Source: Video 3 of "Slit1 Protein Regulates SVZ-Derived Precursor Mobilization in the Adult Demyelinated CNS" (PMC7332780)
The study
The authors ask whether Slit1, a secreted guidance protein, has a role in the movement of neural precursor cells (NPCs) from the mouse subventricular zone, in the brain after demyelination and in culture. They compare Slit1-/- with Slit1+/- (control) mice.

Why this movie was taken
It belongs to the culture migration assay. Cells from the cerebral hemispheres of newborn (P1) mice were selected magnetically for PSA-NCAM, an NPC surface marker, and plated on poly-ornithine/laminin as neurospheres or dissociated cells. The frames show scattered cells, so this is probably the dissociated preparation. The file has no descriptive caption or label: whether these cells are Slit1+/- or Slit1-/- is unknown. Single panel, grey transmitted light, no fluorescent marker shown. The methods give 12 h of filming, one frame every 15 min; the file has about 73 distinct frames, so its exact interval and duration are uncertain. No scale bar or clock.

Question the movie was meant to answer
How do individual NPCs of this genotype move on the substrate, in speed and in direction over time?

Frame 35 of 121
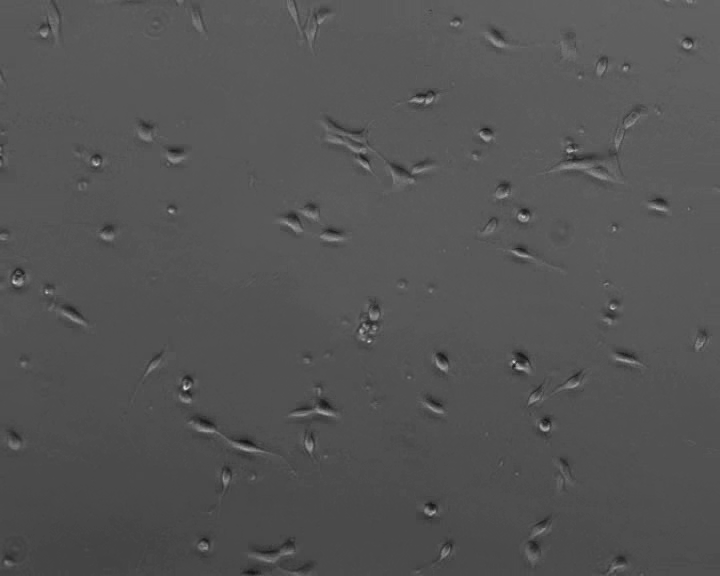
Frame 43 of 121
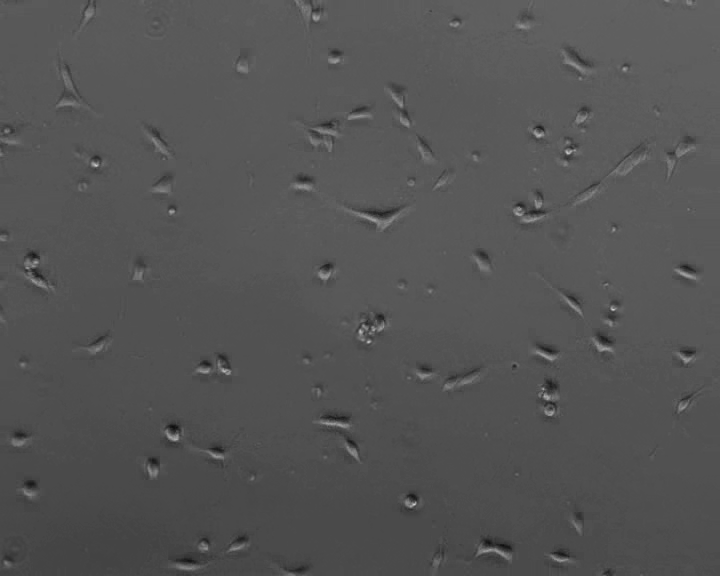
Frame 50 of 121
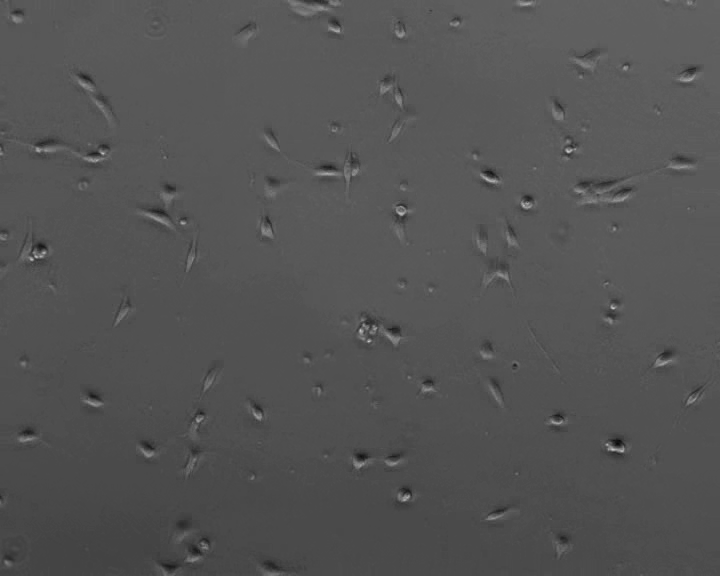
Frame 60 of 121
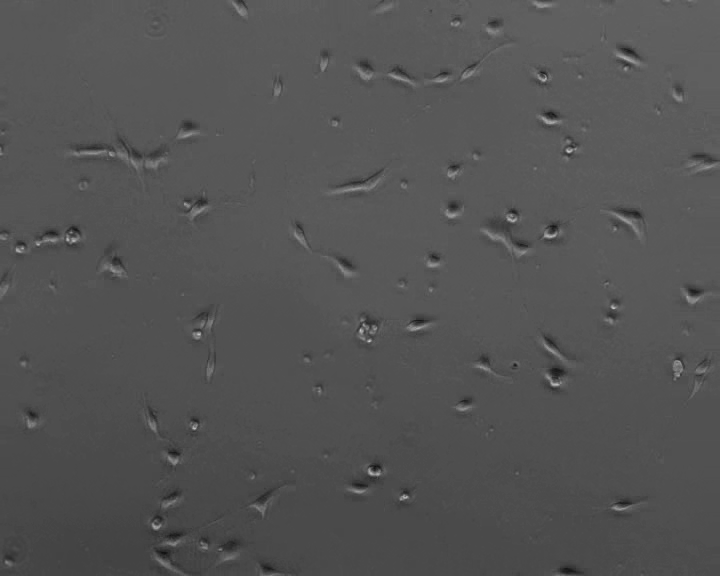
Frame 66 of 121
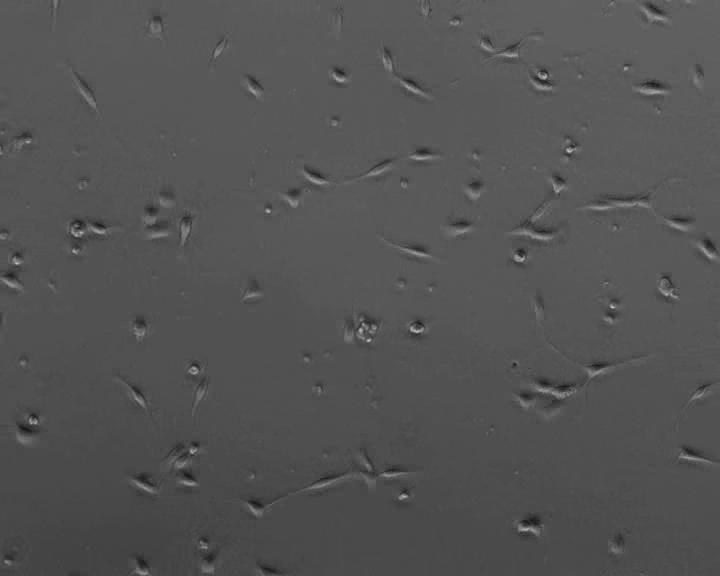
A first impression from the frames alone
One motile cell takes up a stationary round body and carries a changing load for the rest of the movie. Seen: a particle-bearing round body fixed since frame 1 is touched by a neighbour (frames 28-31) and is gone from its place by frame 35, when a cell with bright granules sits nearby. That cell then crawls, elongates, rounds and turns repeatedly. Its load looks like many granules around frames 66-73, but often like one or two discrete particles at frames 93-107, sometimes held at the far end of a process. Established: microglia and some neural progenitors can engulf dead cells. Inference: the carrier may be clearing, shedding or merely dragging material, and the apparent decline in granules could be digestion, loss or focus. A contaminating phagocyte is a serious alternative to a precursor.

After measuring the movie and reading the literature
A crawling brain precursor-like cell carries cell debris
In a culture of migrating mouse neural precursors, one crawling cell probably picks up a stationary round body and carries bright particles to the end of the film; a few other bodies in this and a sister film are shifted or towed, though most touched bodies stay put, and swallowing is not shown.

What cannot be tested comes first: the film has one grey channel, so it cannot show whether the load is inside the cell, whether the round body is dead, or whether the carrier is a precursor.

Round bodies litter this sorted culture. One, near (573,380), sits still from frame 1 with a small satellite shifting around it. A smooth crawling cell touches it at frame 31. At 33 two elongated profiles lie in line; by 35 the body is gone and a cell nearby carries bright particles. Its template match falls from 0.87 to 0.06 while drift stays within about 4 px. Pick-up is probable, but only one distinct image covers it.

The loaded cell can be followed by eye to the end, over about 914 px. From frame 83 one discrete particle moves with the soma (step correlation 0.91, 15 steps). It goes out to 37 px at the end of a process at 103-105 and is back at 21 px by 108. It is therefore carried outside the soma outline for part of the time. It may also have come from debris passed at 83-88. The suggested decline in granules was not shown, with a crude detector.

Other cases exist but are few. At upper left of Video 3, cells carry a group of three or four bodies from about frame 93. In Video 4, five of 40 static spots shift at cell contact, and one is left standing a short way off to the end. Against any broad claim, 45 of 59 static spots in the two films stay, and 30 of those were touched or passed closely. Pick-up is thus the exception. Videos 1 and 2 are too crowded to test.

Adhesion and towing fits best (about 65%). Engulfment by a precursor (17%) or a contaminating phagocyte (12%) stays open: the carrier is unusually granular, and no microglial marker appears in the passages read.

The paper plots speed and turning; its supplementary images are in vivo stains. The nearest precedent is a culture in which astrocytes gather corpses and a neuron pulls one in by its process. What is left is small: a cell in a sorted precursor culture that keeps migrating with its load. A pH-sensitive label on dead cells plus a membrane dye, then Iba1 and PSA-NCAM staining of the tracked carrier, would decide it.

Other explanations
1. Engulfment by a neural or oligodendrocyte precursor, about 17%. For: body vanishes from its place, disc and granules inside the outline; stem-cell uptake of apoptotic fragments is reported. Against: no image shows enclosure; no steady loss of spots; a particle is held outside on a process.
2. Contaminating phagocyte such as microglia, about 12%. For: persistently granular, compact carrier; most other cells leave bodies alone. Against: it elongates and extends a thin process like its neighbours; the paper reports 90-94% PSA-NCAM+ and 90-91% Nestin+ cells. No microglial marker is mentioned in the passages read, so it stays open.
3. The round body was alive and spread or crawled off at 33-35, and another granular cell was followed, about 5%. For: moving satellite, one intermediate image. Against: by eye the profile count there falls by one and the approaching cell looked smooth.
4. Focus, drift or compression artefact, about 1%: drift is at most about 4 px and 14 of 19 static spots persist.

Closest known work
Nearest: PMC3312890 (opened): time-lapse of mouse neural-stem-cell-derived cultures; astrocyte processes adhere to corpses and gather them, and a neuron adheres to a dead cell by a process and pulls it to the soma. Same: process-held corpse drawn to a cell. Differs: injured, differentiated mixed culture; gatherers did not migrate; 21 of 26 contacted neurons died. What is left as new: a crawling cell in a sorted precursor culture that keeps migrating with its load (1 carrier).
PMC9537123 (opened): neural stem cells phagocytose apoptotic fragments. Differs: added labelled fragments, fate question, no towing seen in the passages read.
PMC6364505 (opened): Dictyostelium picks up and drags particles by non-specific adhesion; 24 of 44 collisions are singled out in the passage, which was cut before the outcome. Differs: organism and cargo.
PMC11263107 (opened by keyword): review of oligodendrocyte-precursor phagocytosis of axons, synapses and myelin. Differs: no corpse towing.
PMC9889886, PMC9534756 (search results only): oligodendrocyte precursors ingest axons or synapses.

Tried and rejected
'Routine' collection of bodies: rejected, since 45 of 59 early-static spots stay and 30 of those 45 were contacted. The contact measure uses pixel change in a ring, so it includes near passes and its thresholds were set once. Loss score as a pick-up count: rejected; in Video 4 two of nine 'lost' spots are still there, and in Video 3 (686,44) vanishes between frames 35 and 43 with no cell seen at it in the images viewed, (409,180) is still standing at 61, (552,156) seems to join its neighbours after a cell passes and (372,176) is unclear, so only (573,380) is a followed pick-up. Granule decline as digestion: not shown. Template search for the ring body of Video 4 lost it in several images, and two ring bodies cross at 53-60, so hand-over between cells is by eye and uncertain. Speed effect of the load and a genotype comparison were not tested; neither movie is labelled. Searches for neuroblast phagocytosis did not return a direct match.

